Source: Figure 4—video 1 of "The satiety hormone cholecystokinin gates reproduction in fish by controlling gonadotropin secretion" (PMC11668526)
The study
The authors ask which brain peptides control the two kinds of gonadotropin cells in the fish pituitary, which make luteinizing hormone (LH) or follicle-stimulating hormone (FSH), using receptor mutants, calcium imaging and hormone measurements.

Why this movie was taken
To test the peptide cholecystokinin (CCK) on both cell types. An adult transgenic zebrafish head was dissected ex vivo, with the pituitary exposed from below, still connected to the brain and perfused with artificial cerebrospinal fluid. LH and FSH cells both express the red calcium indicator RCaMP2 (brighter when calcium rises); FSH cells also express GFP. Left: red/green overlay identifying LH cells (magenta) and FSH cells (green; white where the colours overlap). Right: same field in a dark-blue to yellow intensity scale, apparently the RCaMP2 signal, with a min:sec clock. Confocal, about 4 Hz, played sped up. Per the methods, CCK is given as a pulse in the first 30 s of a session; the frames shown do not mark it. Scale bar 20 µm.

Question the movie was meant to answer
Does calcium change in LH and FSH cells when CCK is applied, and if so in which cells, when and how coordinated?

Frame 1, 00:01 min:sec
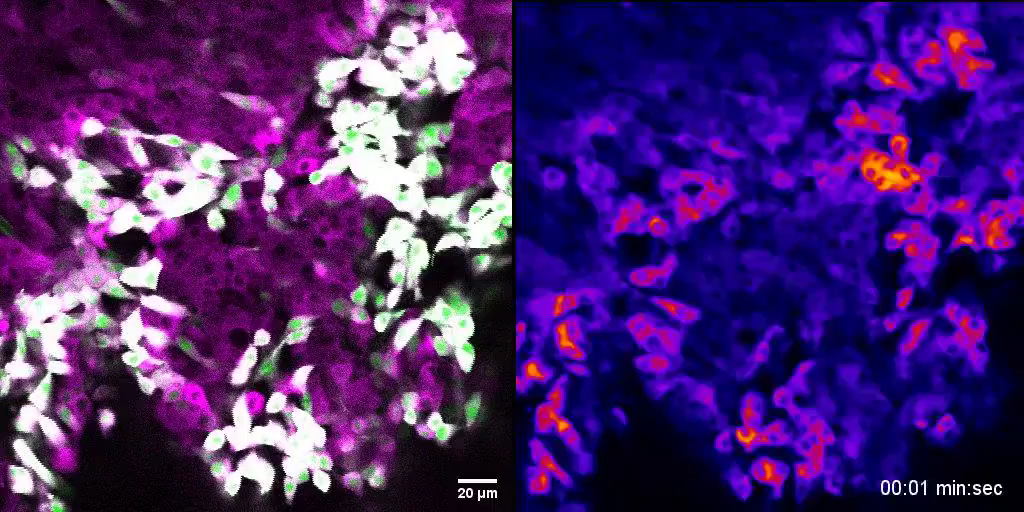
The pituitary's two gonadotrope populations are at or near their starting state, about a second into the recording. In fish, LH and FSH come from separate cells: FSH chiefly supports gamete development, and LH drives final maturation and ovulation or sperm release. Hypothalamic axons reach the gland directly, and their peptides act on receptors that can raise cytosolic calcium by store release and channel entry, triggering hormone exocytosis. In other work, LH cells form a tightly packed, gap-junction-coupled network, whereas FSH cells are more loosely connected.

That architecture fits here: LH cells form a continuous sheet of small, closely apposed cells, while GFP-positive FSH cells lie in clusters and strands around and within it, some elongated. RCaMP2 fills the cytoplasm and largely spares the nuclei, so many cells appear as rings.

RCaMP2 is weak across the LH sheet and moderate, with scattered brighter cells, in the FSH clusters. One frame cannot separate higher resting calcium or spontaneous activity from stronger indicator expression, so each cell must be judged against its own baseline. CCK will probably have had little time to act. The test is whether either population then rises, and whether its cells rise together or individually.

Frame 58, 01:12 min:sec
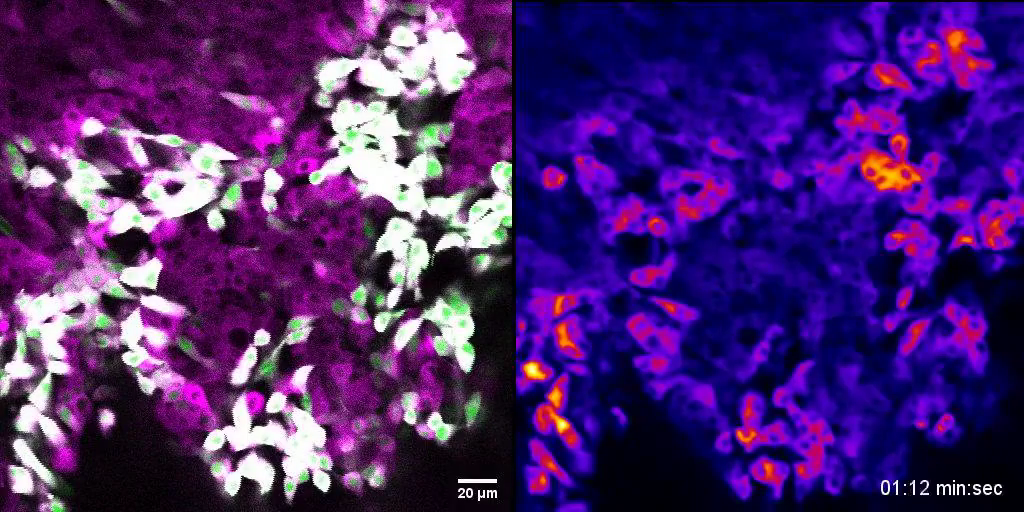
A few FSH cells are now raising calcium, one or two at a time, while the LH sheet stays near its baseline. The earliest are two GFP-positive cells about 20 µm apart in the outer-edge cluster: they flare within a few seconds of each other at about 00:14 to 00:17 and are largely back down by 00:30, and one flares again, more weakly, near 00:58. Two cells in the far upper cluster brighten by about 00:48 and have faded by 01:01. A small pair low on the same flank peaks near 00:58 and is dimmer at 01:12, just as a rounded FSH cell on the opposite side lights up from its own low baseline. One cell in the lateral strand instead climbs gradually from about 00:35 and is still high, with a neighbour also rising. Most FSH cells hold steady.

The brief rises fit loosely coupled cells, each probably releasing stored calcium or firing and admitting it through voltage-gated channels. They are probably spontaneous: FSH cells also flare briefly in an unstimulated recording from the same study, and the first two come while CCK would still be washing in. The gradual strand climb is a better candidate for the first CCK effect. No coordinated response has yet appeared.

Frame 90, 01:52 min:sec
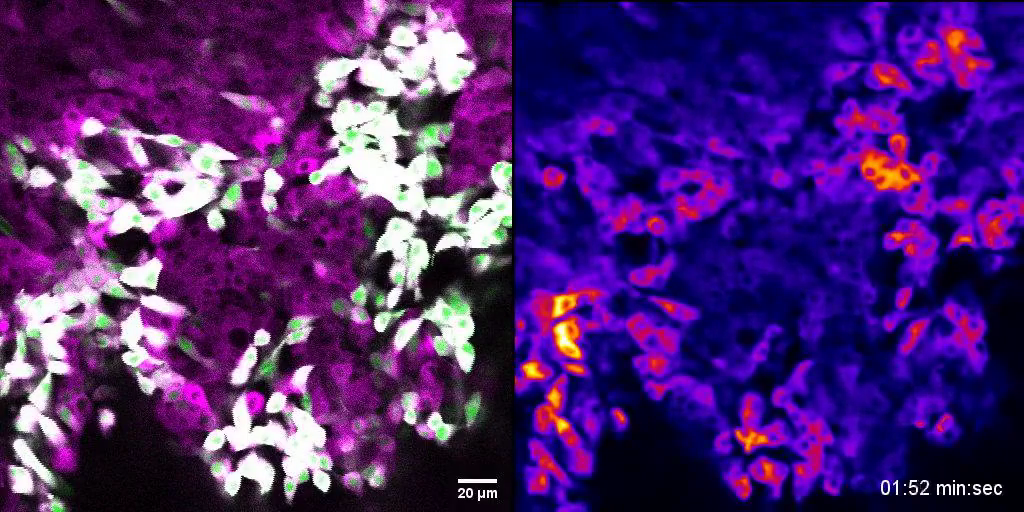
FSH cells in the lateral strand are now moving into a shared calcium rise. The strand cell that climbed first peaks near 01:25 and is already easing, while two neighbours that had barely changed step up sharply to about 01:35 and hold there to 01:52. Adjacent cells join over the next 20 s, including a small isolated GFP-positive cell from about 01:33 and an elongated neighbour by 01:46.

Elsewhere the FSH responses are brief: two or three adjoining cells in the opposite cluster flare together at about 01:30 and are mostly back down by 01:46, and a small pair lower on that flank peaks at 01:38 and fades.

The central LH sheet stays at its baseline, but a few GFP-negative cells, presumably LH cells, begin to brighten from about 01:30, some close to the strand and some in the upper sheet. They start much dimmer than the FSH cells, so rises of roughly 1.4- to 2-fold by 01:52 are easy to miss.

Brief rises could reflect store release or bursts of firing, while the plateau probably needs continued calcium entry. Stepwise local recruitment, now involving some cells of both types, would fit CCK reaching cells at different times, or weak coupling between neighbours; spontaneous activity is less likely but not excluded.

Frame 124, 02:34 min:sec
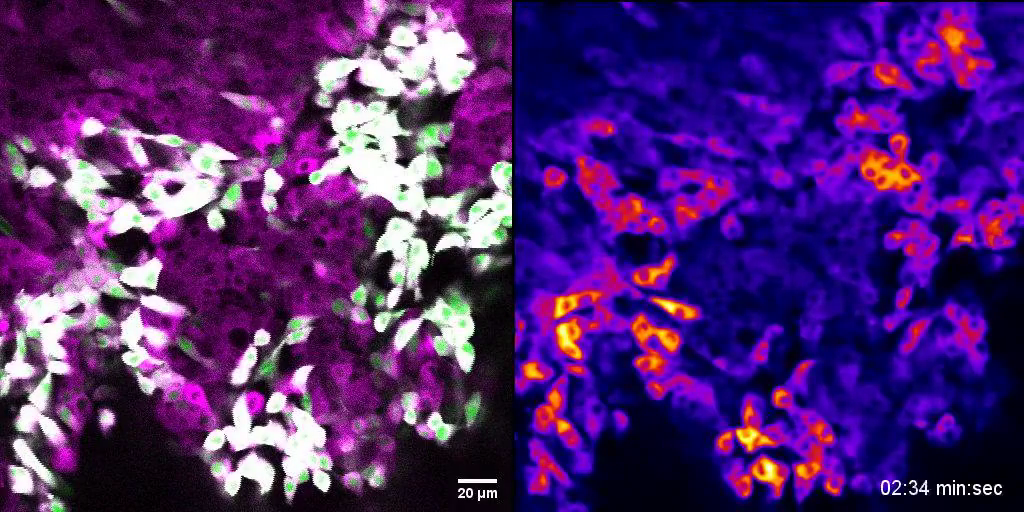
FSH cells are now being recruited cluster by cluster into a sustained calcium rise. The lateral strand is still high, although its earliest cells and the small isolated cell are already easing. In the neighbouring GFP-positive group bordering the LH sheet, one cell rises by 01:59, its partner and a spindle-shaped neighbour by about 02:08, and the cell above by about 02:25. The next cluster beyond climbs more weakly and gradually through 02:34. Separately, FSH cells near the lower edge step up from about 02:06, with more joining by the end.

Delays of seconds to tens of seconds, and rises in non-adjoining clusters, argue against fast electrical coupling as the main driver. They better fit gradual CCK arrival or differing cell sensitivity, although slow local signalling remains possible. The long plateaus suggest continued calcium entry or repeated release, conditions that could support FSH secretion. The opposite clusters remain mostly steady apart from brief flares around 02:13 to 02:17 and a slight upward creep in the far upper one.

The central LH sheet stays flat, but the few GFP-negative cells that began rising earlier hold most of their gain, and another in the upper sheet brightens by about 02:22. One below the strand has instead peaked near 01:55 and fallen back. A minority of LH cells thus seems to be responding, weakly and on the same early timetable as the strand.

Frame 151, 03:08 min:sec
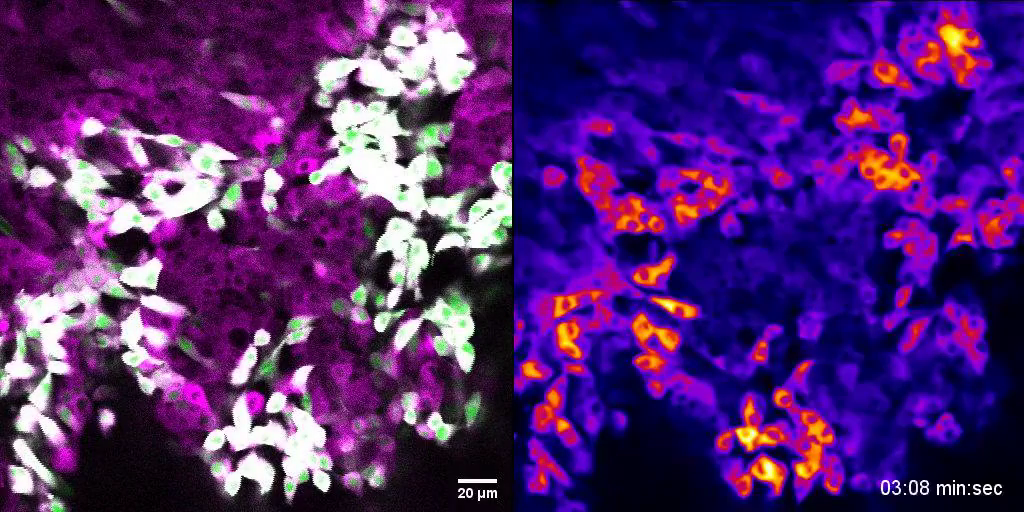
FSH cells are still joining the calcium rise, now mostly by slow ramps. The GFP-positive cluster beyond the lateral strand, only weakly raised earlier, climbs in many cells together from about 02:41 to 03:08. Near the lower edge, a second arm of FSH cells rises by about 02:46 and stays up. The far upper cluster on the opposite flank, which had been creeping up, now brightens clearly, and the middle cluster beside it begins to follow; whether that lasts cannot yet be judged. The strand stays elevated, but its brightest cells have dimmed by roughly 15%.

Seconds-long ramps shared by neighbours fit slow receptor-driven signalling better than fast electrical spread. CCK receptors typically couple through Gq to store release, and continued channel entry could sustain the plateaus. Staggered onsets probably reflect peptide access or sensitivity, though paracrine relay remains possible.

Most LH cells, including the central sheet right beside responding FSH cells, remain near baseline, so poor delivery alone is unlikely to explain their silence; lower CCK sensitivity is more plausible. A handful of GFP-negative cells near the strand and in the upper sheet are still raised about 1.5-fold or more. In other work CCK receptor transcripts are enriched in zebrafish gonadotropes that express both hormone genes [PMC13275923], so these may be such mixed cells, but the movie cannot identify them.

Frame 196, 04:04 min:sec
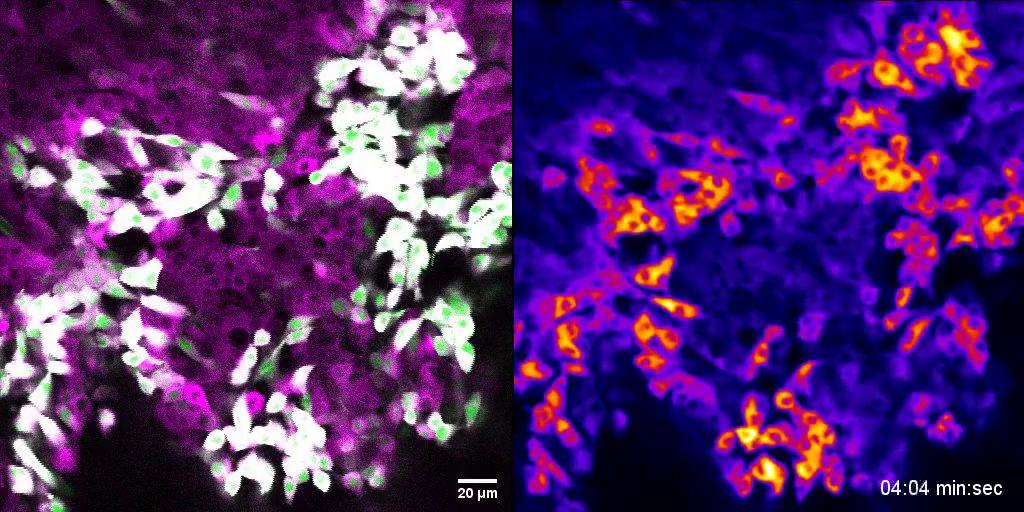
FSH cells have now reached a population-wide calcium elevation, because the late-responding clusters opposite the lateral strand have kept climbing rather than flaring and fading as they did earlier. The far upper cluster gains about another quarter between 03:08 and 04:04, and the middle cluster nearly a fifth. The FSH groups below them, along that same flank, rise too, mostly after about 03:25, as does the outer-edge cluster. The GFP-positive cluster beyond the strand also gains further, in several adjoining cells together. By 04:04 more than four-fifths of FSH cells stand at least 25% above their own start. The border group and lower edge keep their plateaus, while several strand cells dim further.

FSH cells are thus coordinated over minutes, not seconds: onsets were staggered, but the elevations now overlap. If CCK came only in the first 30 s, lingering peptide or prolonged receptor signalling, probably with continued calcium entry, could sustain them.

The central LH sheet stays near baseline despite the gap-junction coupling known from other work, so little FSH-cell signal seems to spread into it. Of the few GFP-negative cells that rose, some have returned to near their starting level while others remain raised, so their response is smaller and generally shorter than that of their FSH neighbours.

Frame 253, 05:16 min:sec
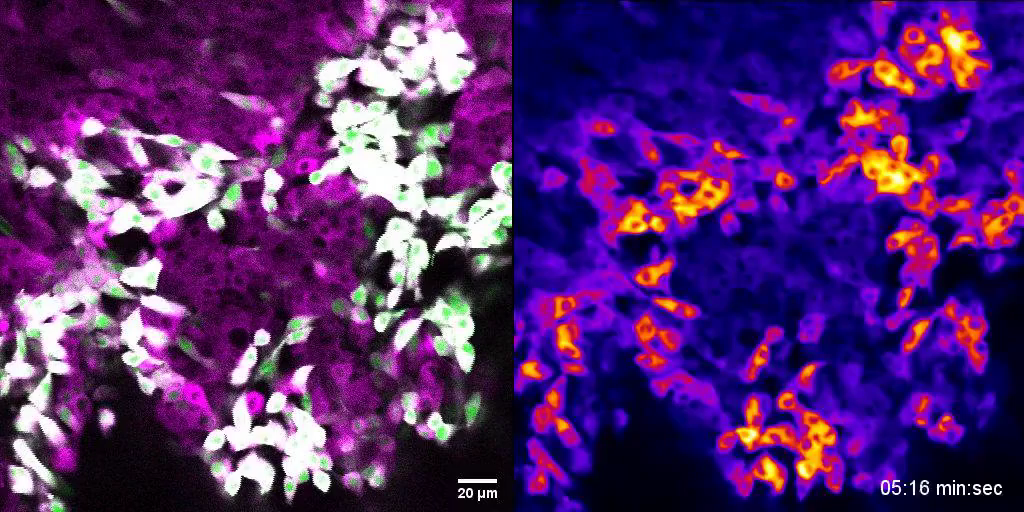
FSH cells are now mostly sustaining their calcium elevation, with its strength shifting from early to late responders. Along the late-responding flank, the middle cluster gains nearly another fifth and begins to level off by 05:16. In the group below it, one cell climbs between about 04:20 and 05:00 and stays high, and FSH cells further down also climb. The group bordering the LH sheet and the outlying upper strand cells sag gradually, while the brightest strand cells have stopped falling and one or two recover slightly, and the lower-edge cluster largely holds.

The sag could reflect receptor desensitisation, CCK washout or stronger calcium extrusion; indicator bleaching may contribute, but cannot explain the simultaneous gains elsewhere. The response thus seems to run on a local timetable, probably set by peptide access and cell sensitivity. Two brief flares near 04:27, one in a small cell on the late flank and one at the gland's outer edge, show that individual cells can still add transients to the shared plateau.

The central LH sheet still shows no clear rise, and most of the few GFP-negative cells that brightened have fallen back, so prolonged FSH-cell activation has not recruited the LH population.

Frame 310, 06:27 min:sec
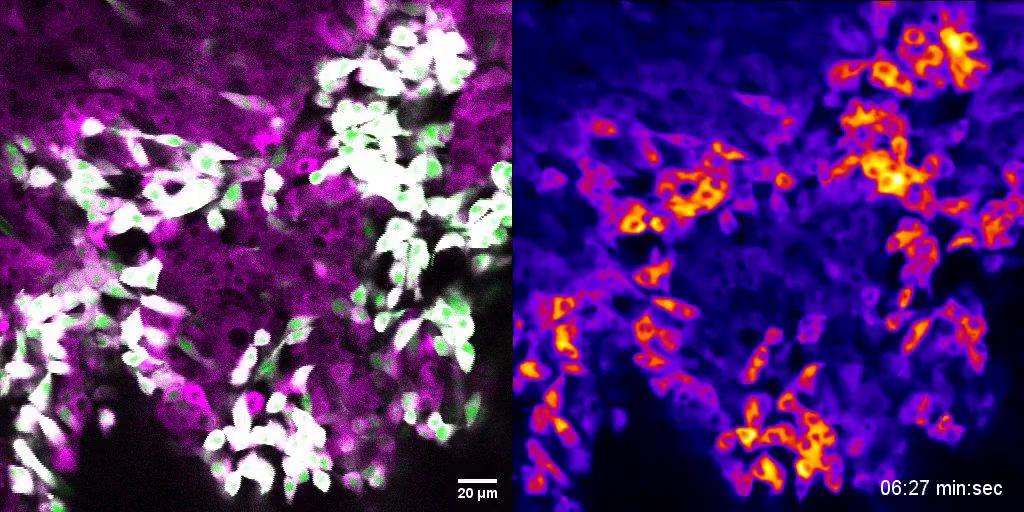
FSH cells are now drifting slowly down from their calcium plateau, and most remain elevated more than six minutes into the recording. The late-responding flank has stopped gaining: its middle cluster stays high, but the far upper cluster, the group below and the outer-edge cluster fade gradually through 06:27. The outlying upper cells of the lateral strand also dim, while its brightest cells regain several percent and the lower-edge cluster eases only slightly.

A crescent-shaped cell near the outer edge brightens sharply around 05:22, and its neighbour about 20 µm away flares within a couple of seconds of it. These are the two cells that flared together near 00:16, so they may share an input or weak coupling, although the neighbour has also flared alone.

The strand cells' recovery shows that bleaching does not dominate the decline. Falling receptor drive, through CCK washout or desensitisation, would also produce this slow decay, with calcium pumps gradually outpacing release and entry. The incomplete recovery suggests that some signalling persists, probably prolonging the conditions for FSH secretion, which this movie does not measure.

The LH sheet again shows no general rise, so a response merely delayed by minutes looks increasingly unlikely.

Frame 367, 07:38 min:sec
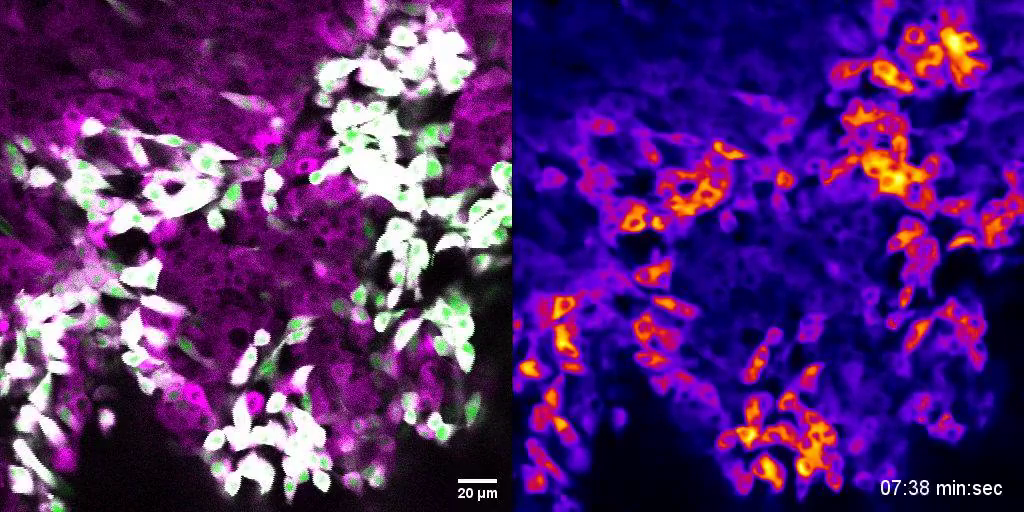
FSH cells are still easing down slowly from the plateau, and most remain well above their early levels at 07:38. The group low on the late-responding flank and some outlying upper strand cells dim a little further, while the lower-edge and middle clusters change little.

Transients now stand out against this decline. The crescent-shaped outer-edge cell brightens again at about 07:09, this time without its neighbour, and has partly subsided by 07:38. A small late-flank cell flares at 07:27, then drops within about 12 s to below its level at 06:27. Such abrupt falls are too fast for bleaching and probably reflect a stop in release or entry while pumps clear calcium.

The 07:27 flare is not solitary: one or two small FSH cells farther down the flank, and more weakly cells in the group above it, brighten within about 3 s of it, across nearly 100 µm, while other clusters do not. More cells coincide than their separate rhythms would readily explain, which hints at a shared input or weak coupling along this flank, but one such event does not settle it.

The LH sheet again shows no general rise, so the sustained response remains largely confined to FSH cells.

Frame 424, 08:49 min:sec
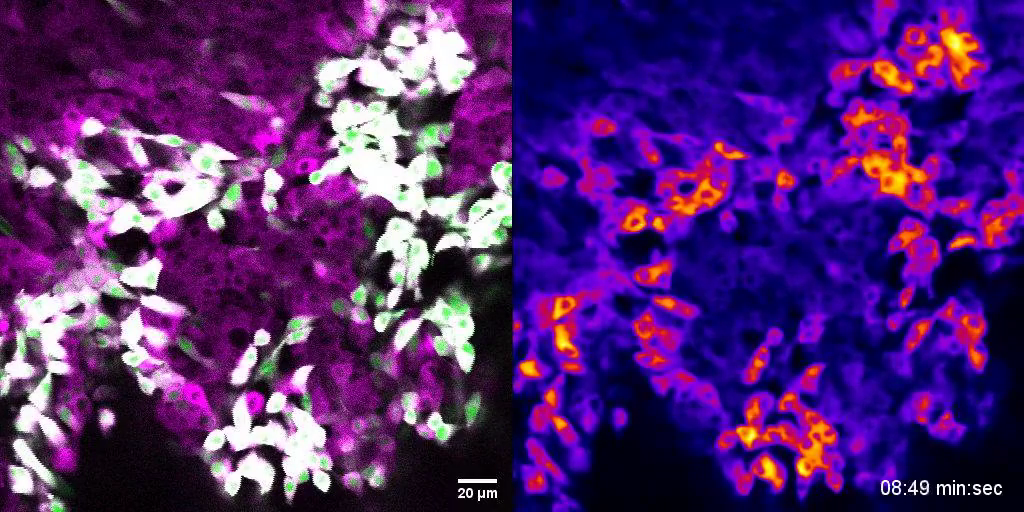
FSH cells now hold a nearly level calcium elevation, with the slow decline almost stalled and some cells regaining calcium. In the group low on the late-responding flank, which had been fading, a few adjoining cells climb from about 08:15 and remain up at 08:49. An outlying upper strand cell also edges higher. Bleaching cannot produce such recoveries, so these cells are probably still able to release or admit calcium.

The crescent-shaped outer-edge cell brightens moderately near 07:46, is lower from 08:02 to 08:26, peaks again near 08:36 and is lower by 08:49. Together with its earlier flares, this suggests repeated but irregular transients, perhaps cycles of store release and refilling or bursts of firing. Its outer-edge neighbour, which has sometimes flared with it, stays quiet, so in this stretch its pacing is probably cell-autonomous.

The central LH sheet still shows no rise, even beside FSH cells that are renewing their activity; one or two GFP-negative cells near the lateral strand and in the upper sheet creep upward.

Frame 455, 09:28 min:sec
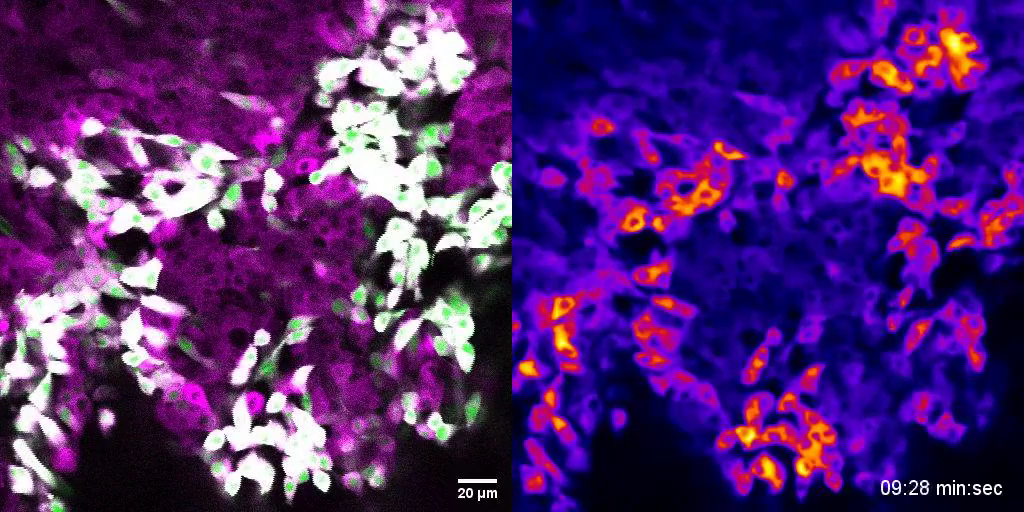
FSH cells are still holding much of their calcium elevation, with brief transients on top. In the late-responding flank, a rounded cell at the lower margin of the middle cluster goes from modest calcium at 08:56 to among the brightest at 09:02, is partly down by 09:08 and back near its starting level by 09:16. An elongated cell about 60 µm down the flank peaks within a second or two of it. Two or three small cells near the bottom of the flank then brighten together at about 09:12 to 09:15, and another small cell above them peaks near 09:17 and has faded by 09:28. Most cells elsewhere stay steady, so firing along this flank looks partly clustered in time, though each burst takes in only some of its cells. The quick falls also show that these cells can still clear calcium, so the shared plateau probably reflects continuing release or entry rather than failed extrusion.

The adjoining cells low on this flank that had regained calcium dim again by 09:28, so that renewal was temporary.

The central LH sheet still shows no rise, but two GFP-negative cells that had responded early, one beside the lateral strand and one in the upper sheet, brighten again to roughly 1.6 to 1.7 times their starting level. Renewed activity in a few probable LH cells is therefore possible at the end.

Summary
Separate pituitary cell populations make LH and FSH, and hypothalamic peptides can act on their receptors to raise calcium, which promotes hormone release. At 00:01 RCaMP2 was weak across the LH sheet and moderate in most FSH clusters. Until about 01:12, FSH cells rose mainly singly or in pairs, starting with two outer-edge cells near 00:16. The lateral strand rose from about 00:50 and peaked near 01:54; the group beside it and the lower edge followed by 02:34, and the opposite flank later, most of it passing half its rise between about 03:25 and 04:05. By 04:04 more than four-fifths of FSH cells were at least 25% above their start. The strand sagged and then partly recovered while late clusters still gained, and after about 06:00 the population drifted down slowly with transients on top. Clusters kept roughly 30 to 80% of their peak rise at the end. The central LH sheet stayed near baseline, but about six GFP-negative cells near the strand and in the upper sheet rose 1.6- to 2.2-fold, mostly transiently, from about 01:30. This fits FSH cells responding to CCK, probably through Gq-coupled store release and continued calcium entry, with local timing set by peptide access or sensitivity. Secretion was not measured.

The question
Partly answered. Calcium rises in most FSH cells but in only a minority of probable LH cells: compare 00:01 with 02:34, 04:04 and 09:28. FSH coordination is slow, with onsets spread over about three minutes and elevations that overlap by 04:04; it is not a synchronous spike. Most LH cells stay dim beside responding FSH cells. In a separate preparation from the same study, GnRH raised calcium in nearly all GFP-negative cells within about a minute, about 2.4-fold at the median, so LH cells can respond under this kind of imaging. In an unstimulated recording FSH cells flared individually but showed no shared ramp, which supports attribution to CCK, although there is no pulse marker, clear pre-stimulus baseline or vehicle control here. In medaka, CCK raised calcium in FSH but not LH cells [PMC11211334]. One preparation cannot show how reproducible the LH minority is, and weak GFP could hide an FSH identity.

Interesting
1. FSH recruitment is spatially ordered, from the lateral strand and lower edge to the opposite flank. This could reflect peptide delivery, differing receptor levels or paracrine relay. The order is clear but its cause is not. Reverse the perfusion direction with a tracer dye, uncage CCK locally, or block gap junctions and paracrine signals.

2. A few GFP-negative cells respond on the strand's early timetable while the LH sheet beside them does not. They may be gonadotropes expressing both hormone genes, in which CCK receptor transcripts are enriched in other work [PMC13275923], or LH cells driven by FSH neighbours. The rises are measurable but the cells' identity is a guess. Stain the same gland for both hormones and the CCK receptor after imaging.

3. FSH calcium stays high for minutes, apparently long after a 30 s pulse, and some cells fire transients on the plateau. A crescent-shaped outer-edge cell peaked near 00:17, 05:24, 07:09, 07:46 and 08:36, twice with its neighbour, and several late-flank cells flared within about 3 s near 07:27. Lingering CCK or prolonged receptor signalling could hold the plateau; shared input or weak coupling could align the flares. Persistence is well supported; alignment is suggestive. Wash in a CCK receptor antagonist during the plateau, then test gap-junction block on the full 4 Hz traces.

